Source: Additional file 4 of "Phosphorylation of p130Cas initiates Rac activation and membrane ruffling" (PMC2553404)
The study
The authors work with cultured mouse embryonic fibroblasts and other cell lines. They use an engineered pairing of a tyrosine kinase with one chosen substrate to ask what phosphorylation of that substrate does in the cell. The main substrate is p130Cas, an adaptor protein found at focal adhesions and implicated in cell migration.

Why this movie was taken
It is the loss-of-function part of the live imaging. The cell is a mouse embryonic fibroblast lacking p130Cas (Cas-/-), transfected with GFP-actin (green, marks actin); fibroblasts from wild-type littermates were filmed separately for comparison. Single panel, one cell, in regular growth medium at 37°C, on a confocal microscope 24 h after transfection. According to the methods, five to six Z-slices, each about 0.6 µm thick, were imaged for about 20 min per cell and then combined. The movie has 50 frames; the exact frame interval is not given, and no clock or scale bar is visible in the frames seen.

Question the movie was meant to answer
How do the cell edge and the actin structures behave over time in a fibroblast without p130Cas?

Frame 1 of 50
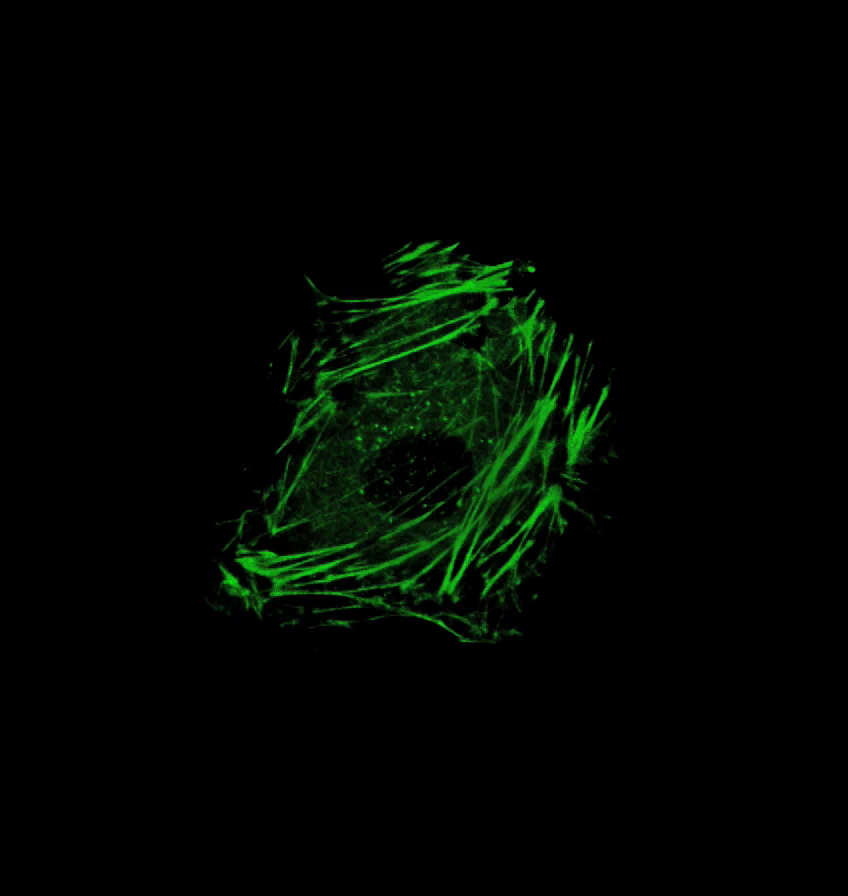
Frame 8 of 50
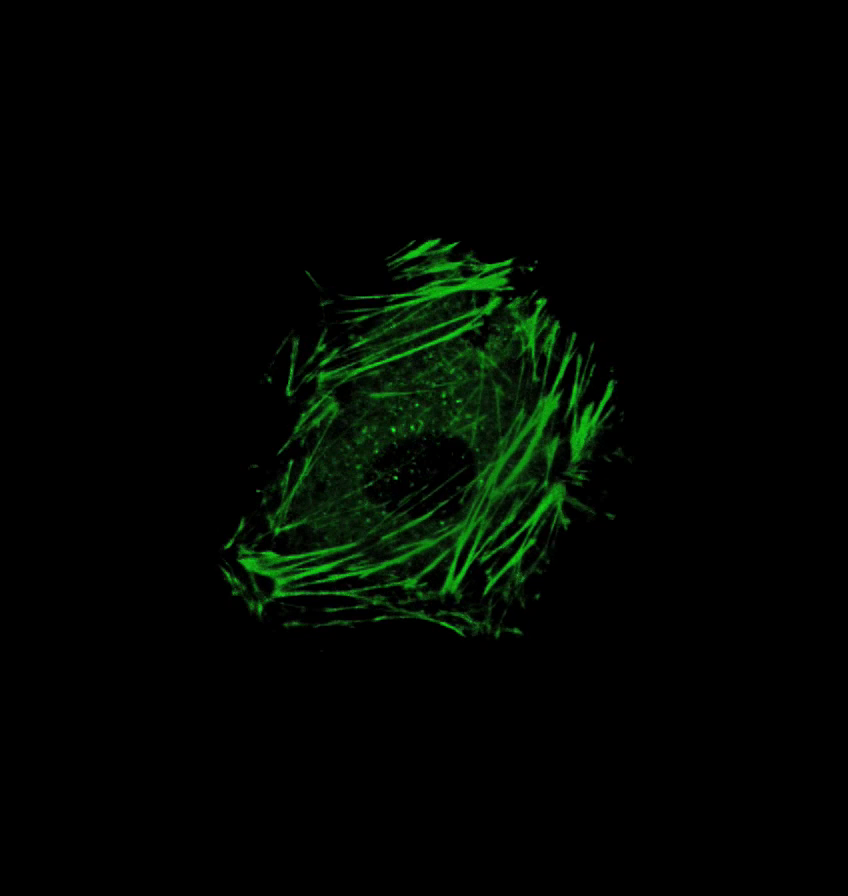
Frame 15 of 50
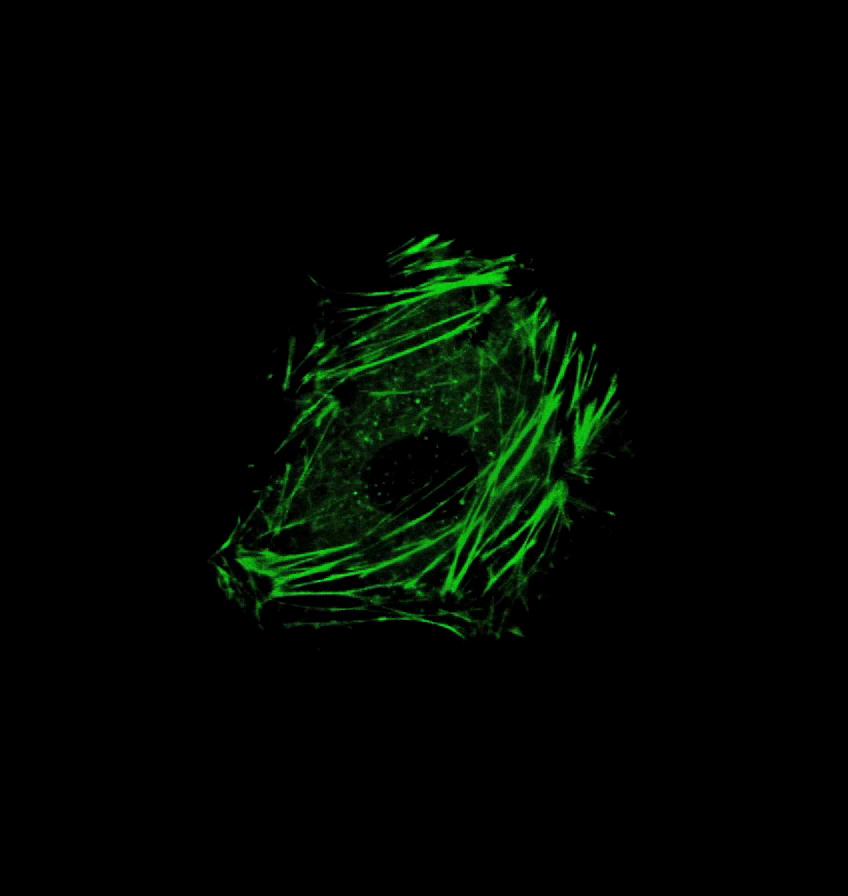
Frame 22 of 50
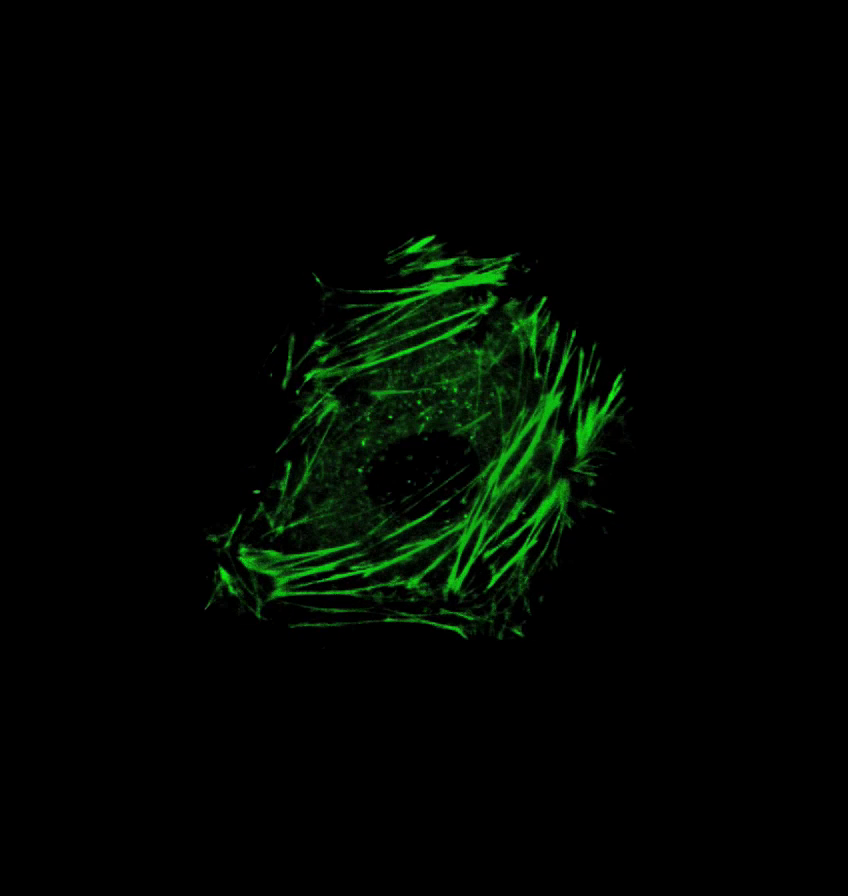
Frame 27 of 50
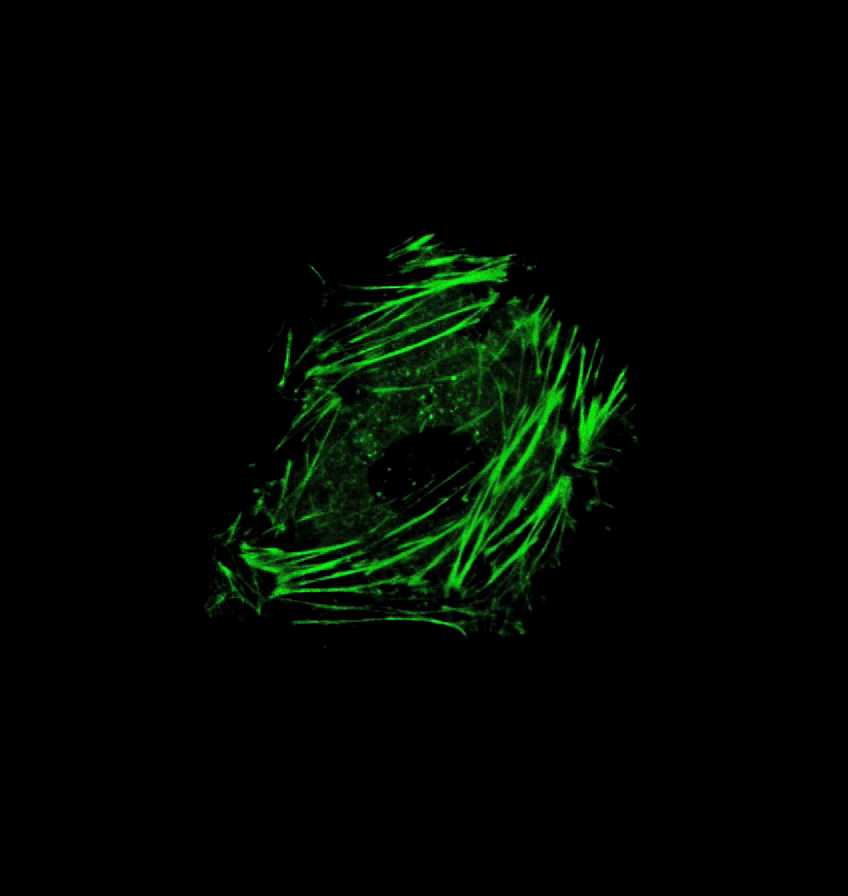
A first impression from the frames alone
The cell lengthens as a graded stretch, and a whole bundle with its inner apex moves outward. Seen: the broad wedge-shaped bundle in the fan moves outward at both its outer tips and its inner apex, by very roughly 6% of the cell's width. The heads of the thick stress fibres just inside it move the same way by roughly half as much, the nucleus by about 2%, and the corner anchors by about 1%. Rigid drift would move all of these equally. Known: adhesion-anchored bundles can slide or treadmill, and long-lived sliding adhesions have been reported in Cas-null fibroblasts [PMC2956669]. Inference: the cell may extend one side by sliding or renewing its adhesion-bundle units outward with no broad sheet in front, pulling the interior along. No adhesion marker is present, so this mechanism is a guess.

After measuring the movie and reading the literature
A "static" cell shifts its actin cables outward
In one fibroblast lacking p130Cas, six of six tracked actin cables on one side moved outward at both ends while the opposite corner moved only a little, so that side of the cell crept forward without an obvious ruffling sheet in front.

This is one cell, with no adhesion marker, so mechanism and any role of p130Cas are untested. The two parts of the first reading that could be tested as mechanism, a graded stretch and a wedge that pulls the interior, did not hold.

What holds is the movement. The authors call the membrane of this Cas-null fibroblast static, yet 6 of 6 tracked bundles on the side facing away from the tapered corner moved outward at both ends, as did 19 of 20 blocks of that region. The wedge's inner apex moved 26 px, neighbouring heads 14-18 px and corner anchors 3-4 px; the nucleus moved 11-14 px. Segmenting the wedge separately confirms that its inner end travels. A speck beside the cell stays within about 3 px, and top and left bundles go elsewhere, so drift cannot be the main cause.

It is not a simple stretch. Displacement levels off at mid-cell and a uniform strain explains little. In 4 of 6 bundles the inner end outran the outer end, so bundles also shorten or rotate. The corner is slow rather than fixed: 5 of 8 of its blocks moved more than 5 px, and nearly half the gain in outline length is a thin extension there. The wedge does not lead: speeds of apex, lower head and nucleus correlate at zero lag, and the heads reach half their travel before the apex.

Five of six bundles moved sideways to their own axis, which growth at one end and loss at the other cannot give alone. Sliding adhesions and renewal at neighbouring sites both remain possible. A dim sheet ahead is not excluded.

None of the four other movies clearly shows the pattern. Wild-type and SYF points move inward on balance; the other two tracked too poorly to judge. No genotype effect can be claimed.

Source passages read and figures 2-5 do not report the movement. The nearest paper, PMC2956669, shows long-lived adhesions in Cas-null cells, many of them sliding. What is left as new is outward, partly sideways travel of whole actin bundles in one such cell: a modest case of known behaviour, and a reminder that a static membrane need not mean a static cytoskeleton. Paxillin with bleached actin marks in several Cas-null, wild-type and rescued cells would settle it.

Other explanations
(1) Stage drift as the whole cause, <3%: corner 3-6 px, speck within about 3 px, apex 26 px, opposite edges diverge. Residual drift of a few px is possible.
(2) Focus or projection change, about 5%: brightness varies and some frame differences are larger, but positions change steadily through them.
(3) Axial treadmilling or tip growth alone, about 10%: new arms do form on the wedge, and the lower head moves along its axis, but 5 of 6 bundles move sideways.
(4) Matcher creep, about 5%: segmentation agrees, settings agree; the inner end of one fan fibre is loose (IQR 8.4-19.9).
(5) General spreading as a contributor, about 25%: top and left bundles move slightly outward, area +6.7%.
(6) Rotation and shortening of fan fibres as the cell rearranges, about 40% as a contributor: inner ends outrun outer ends in 4 of 6.
(7) A dim lamella in front: not excluded; tufts and spots lie beyond the bundles at high gain.
(8) A consequence of Cas loss: cannot tell, n = 1 cell per genotype.

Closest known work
Nearest: PMC2956669 (opened). Cas-null MEFs with vector have focal adhesions that mostly last through 90 min, about three-fold longer than with wild-type Cas; adhesions with several intensity peaks, common in these cells, typically slide. Same cell type. Differs: paxillin-marked adhesions at wound edges; sliding direction not given in the passages read; no actin bundle or nuclear tracking. Left as new: outward, partly sideways travel of whole actin bundles with their inner ends, in one cell.
PMC8610420 (opened): treadmilling stress fibres in fly follicle cells with stationary front and sliding rear adhesions, and citations of rear sliding in cultured cells. Differs: here bundles move at the advancing side.
PMC3817791 (opened): Rac-null fibroblasts without lamellipodia spread, keep adhesions and migrate about four-fold slower. No bundle translation in the passages read.
PMC7407199 (opened): WAVE-complex-null MEFs lack lamellipodia and can move with a thin pseudopod.
PMC3312244 (opened): review; no relevant passage found.

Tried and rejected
Global phase correlation averages unlike regions; not used as drift. Fixed-threshold nuclear segmentation failed mid-movie; replaced by a large template. Uniform affine stretch rejected. Wedge-leads-interior rejected: zero lag, heads earlier in half-time. The tracker on other movies kept 45/119 (S5), 52/143 (S1), 10/188 (S2) and 17/292 (S3) points; absence in S2 and S3 therefore means nothing. Nine literature searches covered Cas-null sliding, treadmilling fibres and lamellipodium-free migration; the first version of this report said ten.

